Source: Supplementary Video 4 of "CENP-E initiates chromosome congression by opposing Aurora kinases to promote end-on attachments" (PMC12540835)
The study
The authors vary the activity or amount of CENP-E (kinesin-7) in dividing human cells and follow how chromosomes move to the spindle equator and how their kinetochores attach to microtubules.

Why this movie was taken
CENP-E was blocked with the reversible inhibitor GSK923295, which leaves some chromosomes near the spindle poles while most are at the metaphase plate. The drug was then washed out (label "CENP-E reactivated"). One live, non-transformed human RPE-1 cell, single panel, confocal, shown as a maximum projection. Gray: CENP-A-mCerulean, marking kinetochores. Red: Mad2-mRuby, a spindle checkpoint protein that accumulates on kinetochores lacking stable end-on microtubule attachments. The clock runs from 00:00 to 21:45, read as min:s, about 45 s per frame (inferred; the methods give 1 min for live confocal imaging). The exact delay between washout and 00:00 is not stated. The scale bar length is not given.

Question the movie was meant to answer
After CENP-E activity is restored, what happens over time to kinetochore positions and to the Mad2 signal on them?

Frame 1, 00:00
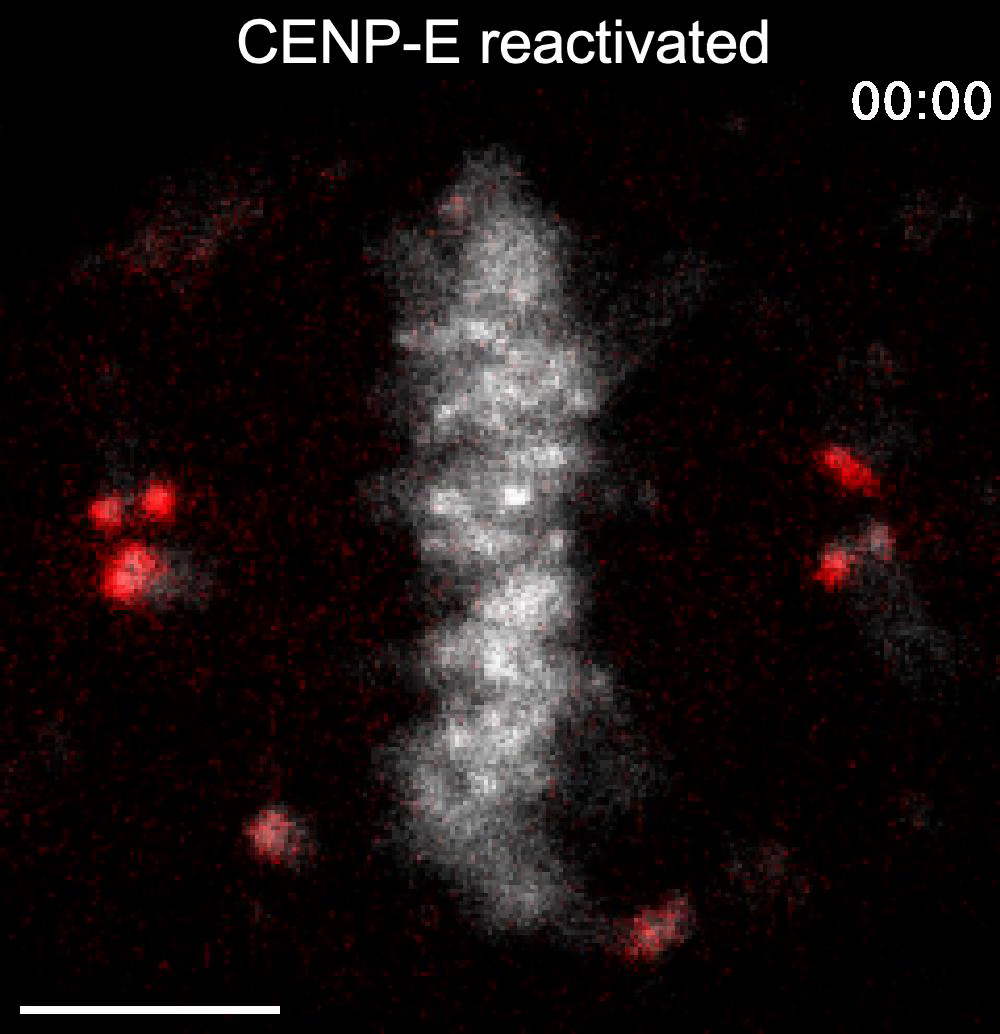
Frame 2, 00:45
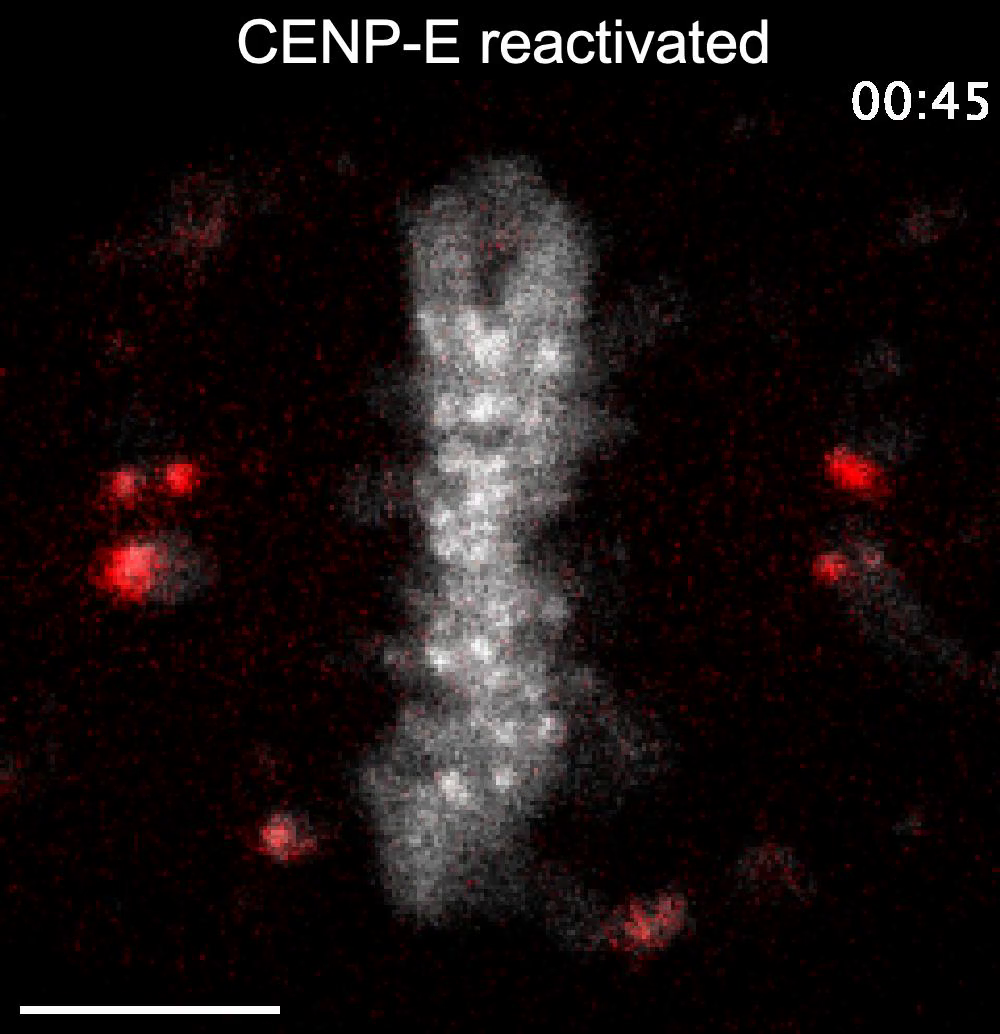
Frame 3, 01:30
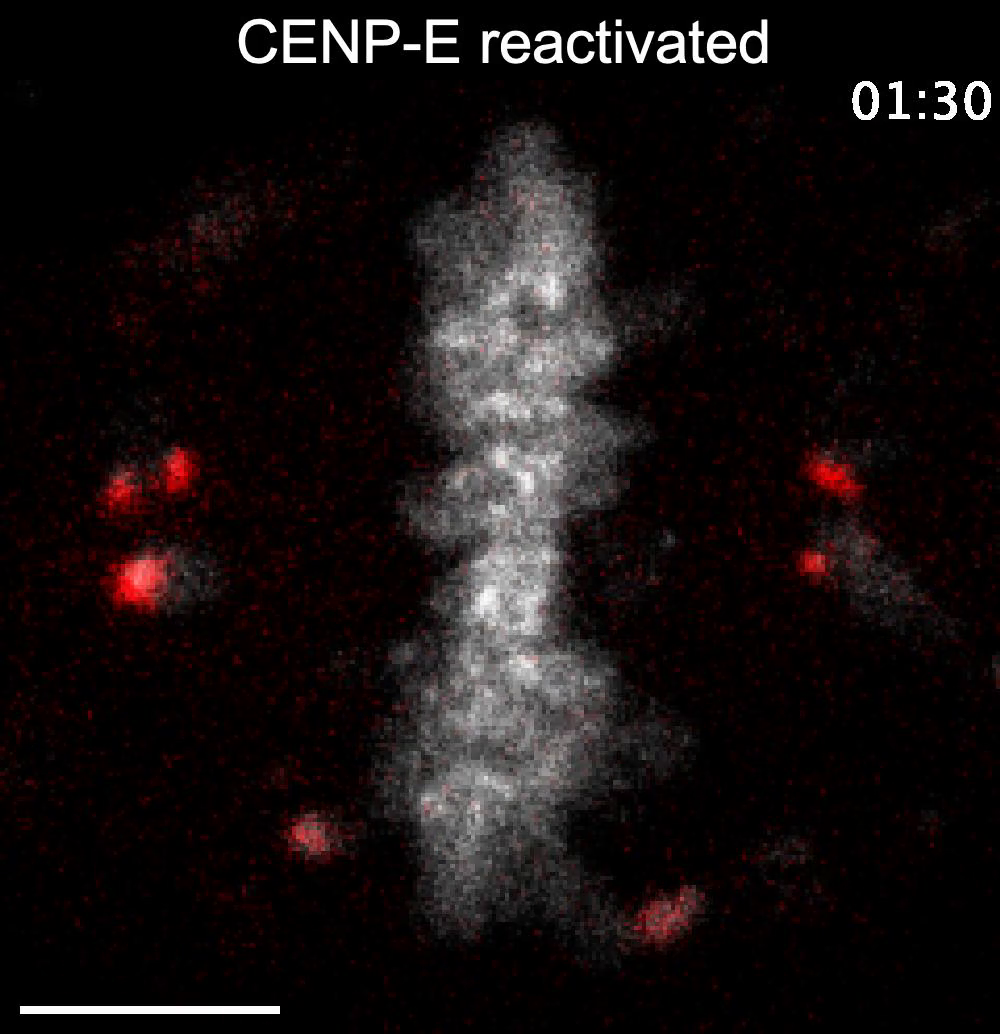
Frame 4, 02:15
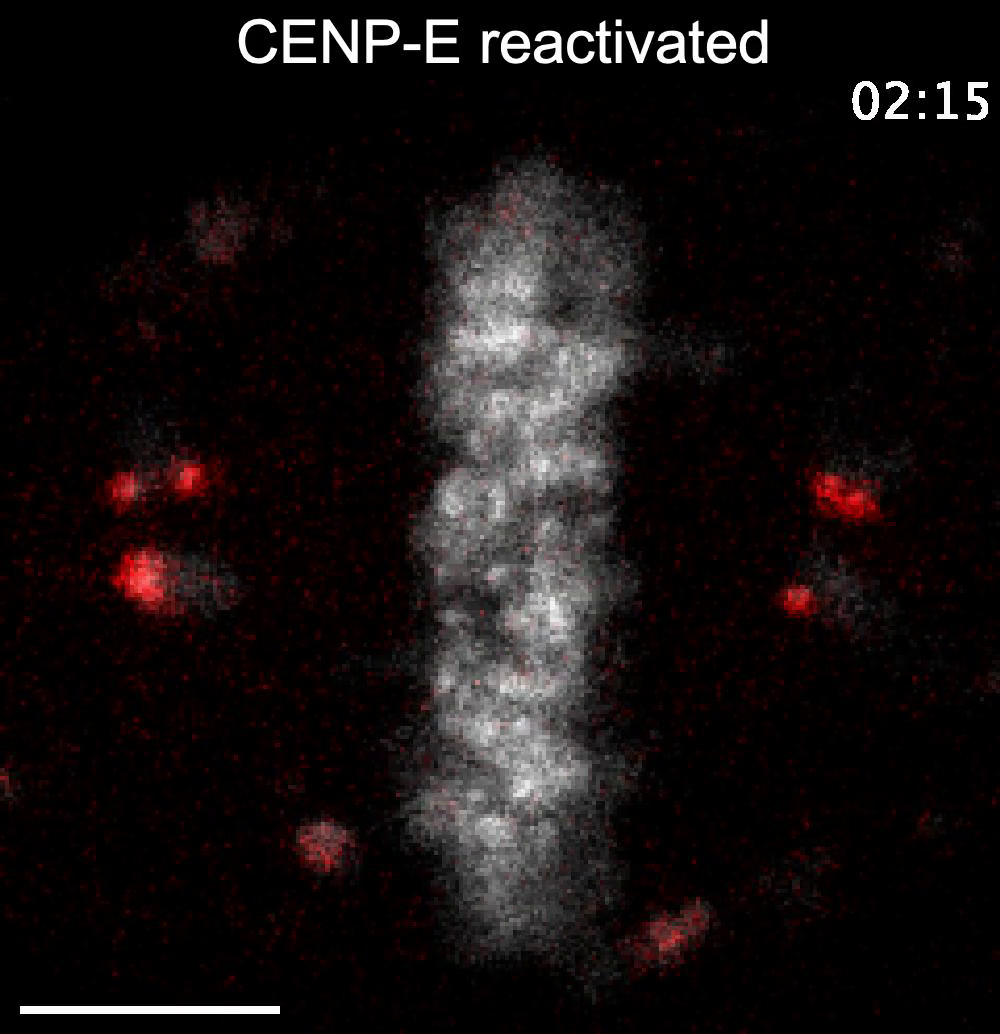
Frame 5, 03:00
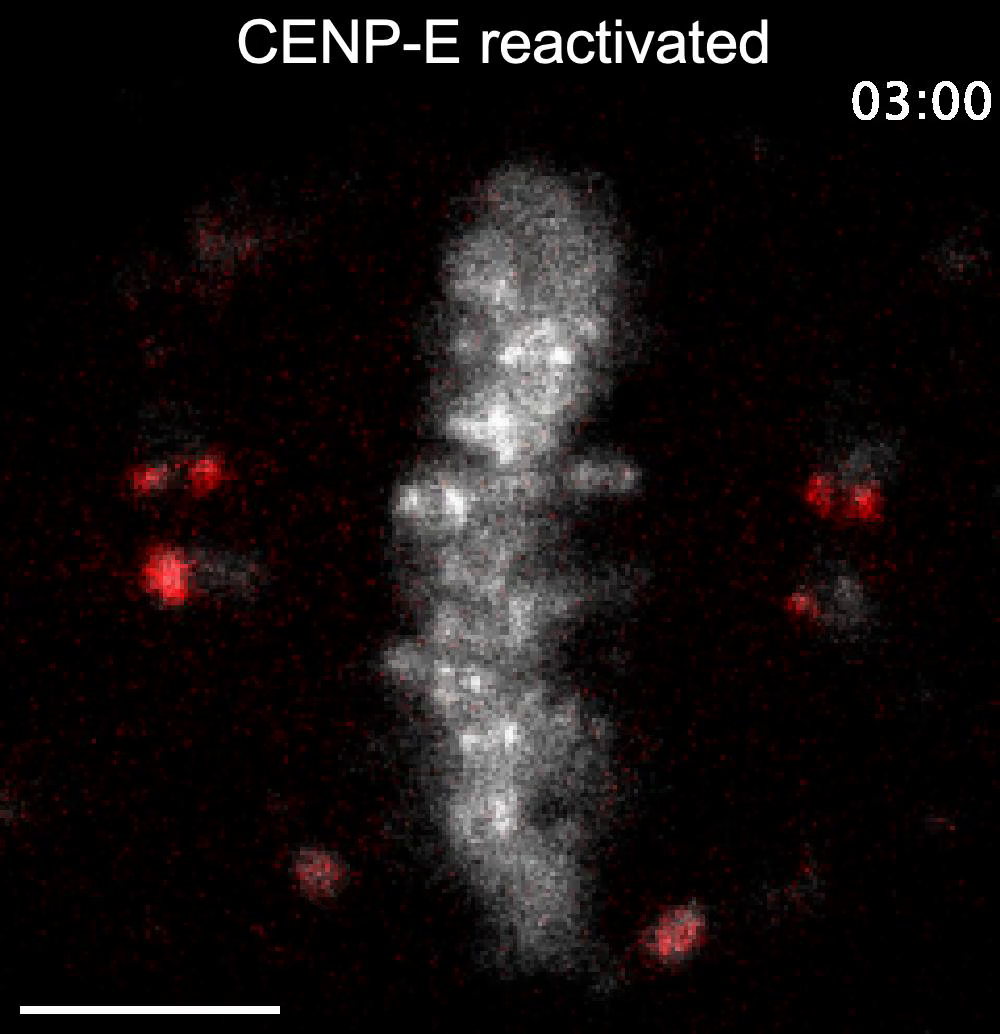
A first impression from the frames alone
Chromosomes congress in opposite postures: body ahead of the kinetochores at one pole, body trailing behind them at the other. Seen: at the first pole, one chromosome's diffuse CENP-A lies on the plate side of its Mad2 foci (about frames 1-9). At the second pole, diffuse CENP-A lies poleward of both Mad2 foci (clearest in frames 10-18), so the kinetochores lead. Established: kinetochore motors pull at the kinetochore, while polar ejection forces push arms away from poles. Inference: if the haze is chromosome arms, posture shows where force acts: kinetochore-led movement fits CENP-E, arm-first posture fits an ejection force holding arms outward while kinetochores are retained near the pole. The summary mentions the haze but not this contrast in force.

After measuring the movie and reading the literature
Congressing chromosomes: body ahead or body behind
In one cell, the faint chromosome body went ahead of its attachment points on one of four clearly readable chromosomes leaving the spindle poles and lay behind or beside them on the other three, and the body-first one did not move more slowly than the two others whose speed could be measured.

What cannot be tested comes first: this movie has no DNA dye, no pole marker and no motor perturbation, so it cannot say what force sets chromosome posture.

When CENP-E is switched back on, chromosomes parked near the poles travel to the plate. The first reader noticed one chromosome whose faint body goes ahead of its Mad2-marked kinetochores and, at the other pole, a body that trails.

The postures are real. On the lower left chromosome the haze lies 0.5-1.1 µm plateward through frames 1-13, 10-25 grey levels on the plate side against about 1 on the other. On the upper right chromosome it lies 0.2-0.6 µm poleward through frame 19 but usually farther sideways. Channel misregistration is about 0.1 µm. Only 1 of 4 readable chromosomes in this one cell is clearly body-first; an edge chromosome may be a weak second case in frames 1-4.

The contrast is not between poles. The upper left chromosome, beside the body-first one, has its haze to the side and later poleward. The body-first haze disappears or reverses slightly at frames 14-16, as the sister foci line up along the spindle axis; afterwards it merges with the plate. The paper reports that kinetochore-axis rotation.

The link to retention is not supported. In frames 4-13 the body-first chromosome moved at 0.39±0.03 µm/min, against 0.45±0.03 for its neighbour and 0.30±0.03 for the obliquely trailing one. Against my reading, it was slightly slower than its neighbour, all three barely moved in frames 1-5, and the step correlations are noisy, reaching 0.32 in one track. Three tracks cannot prove posture irrelevant. The paper reports congression after reactivation without Kid and Kif4a, but arm posture was not scored there. Ejection as a cause of arm direction remains possible.

The likeliest account (about 60%, inferred) is that the haze is arm chromatin whose direction reflects where each chromosome began around the pole. Haze beside polar kinetochores also appears by eye in Videos 2 and 3, but body-first posture could not be scored in any other movie.

Arm posture as an ejection-force readout, and kinetochore motors dominating it, are established in a review I read in part. The source figure shows this very cell with the haze visible, without comment in the passages read. This is one small example of a known kind. A DNA dye with labelled centrioles, across many chromosomes with and without Kid and Kif4a, would decide it; consistently slower body-first chromosomes from matched starting positions would count against me.

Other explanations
Probabilities overlap because 2 can hold together with the best explanation.
1. First reader: ejection force holds arms outward while the kinetochore is retained in body-first chromosomes; CENP-E leads the others (about 10%). For: arms pointing away from a pole are classic ejection behaviour; all tracks were slow in f1-5. Against: L2 not slower than R1; congression after reactivation succeeds without Kid and Kif4a, though that did not test posture. Direct test (chromokinesin loss with arm scoring) not possible here.
2. One radial rule: arms point away from the nearest pole, so they look plateward or poleward depending on whether the kinetochore lies in front of or behind it (about 30% as a contributor). For: R1 and R2 haze splay apart; kinetochores start 6.3-7.3 µm from the plate. Untested: no pole could be located. This would itself be an ejection effect, so ejection as a cause of posture is not excluded; only its link to retention is unsupported.
3. Haze from another chromosome in projection, or out-of-focus signal (about 12% for any one case). For: neighbours about 1 µm apart, L1 early frames contaminated. Against: haze and foci travel together.
4. Channel shift or display artefact (under 3%). For: L2, R1 and R2 haze all lie toward image right. Against: registration about 0.1 µm; L1 haze later lies the other way.

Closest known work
Nearest: PMC5372006 (review, passages read): arms are ejected from poles; Kinesin-10 gives the ejection force needed for arm orientation; CENP-E and dynein at kinetochores dominate over arm ejection (reporting Barisic 2014 and Levesque & Compton 2001, neither opened). Same: the force framework and arm posture as its readout. Left as new: only one body-first chromosome in one washout movie moving no more slowly than two others.
PMC9101661 (review by the same group, passages read): chromosomes congress after ablation of arms; kinetochore pairs rotate parallel to the spindle axis. No arm posture during CENP-E reactivation in those passages.
PMC12540835 (source, opened): same cell; arm posture not scored in what was read.
PMC6359495 (passages read): Kid depletion delays alignment in HeLa; no arm posture in those passages.
PMC4742958 (NuSAP and Kid): seen in search only, not opened.

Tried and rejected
- A difference between poles: rejected, L1 and L2 share a pole and differ.
- Slower movement in body-first posture: not seen against R1; L2 slightly slower than L1.
- Chromatic shift: rejected.
- Locating poles from averaged Mad2 or CENP-A background: no usable pole signal.
- Posture in Videos 2, 3 and 5: by eye only; depth-coded colours and crowding prevented scoring.
- Automatic haze values for L1 in f1-5, L2 after f16 and R1 at f3 and f17: contaminated or failed; not used for posture, though some contaminated frames entered the step correlations.

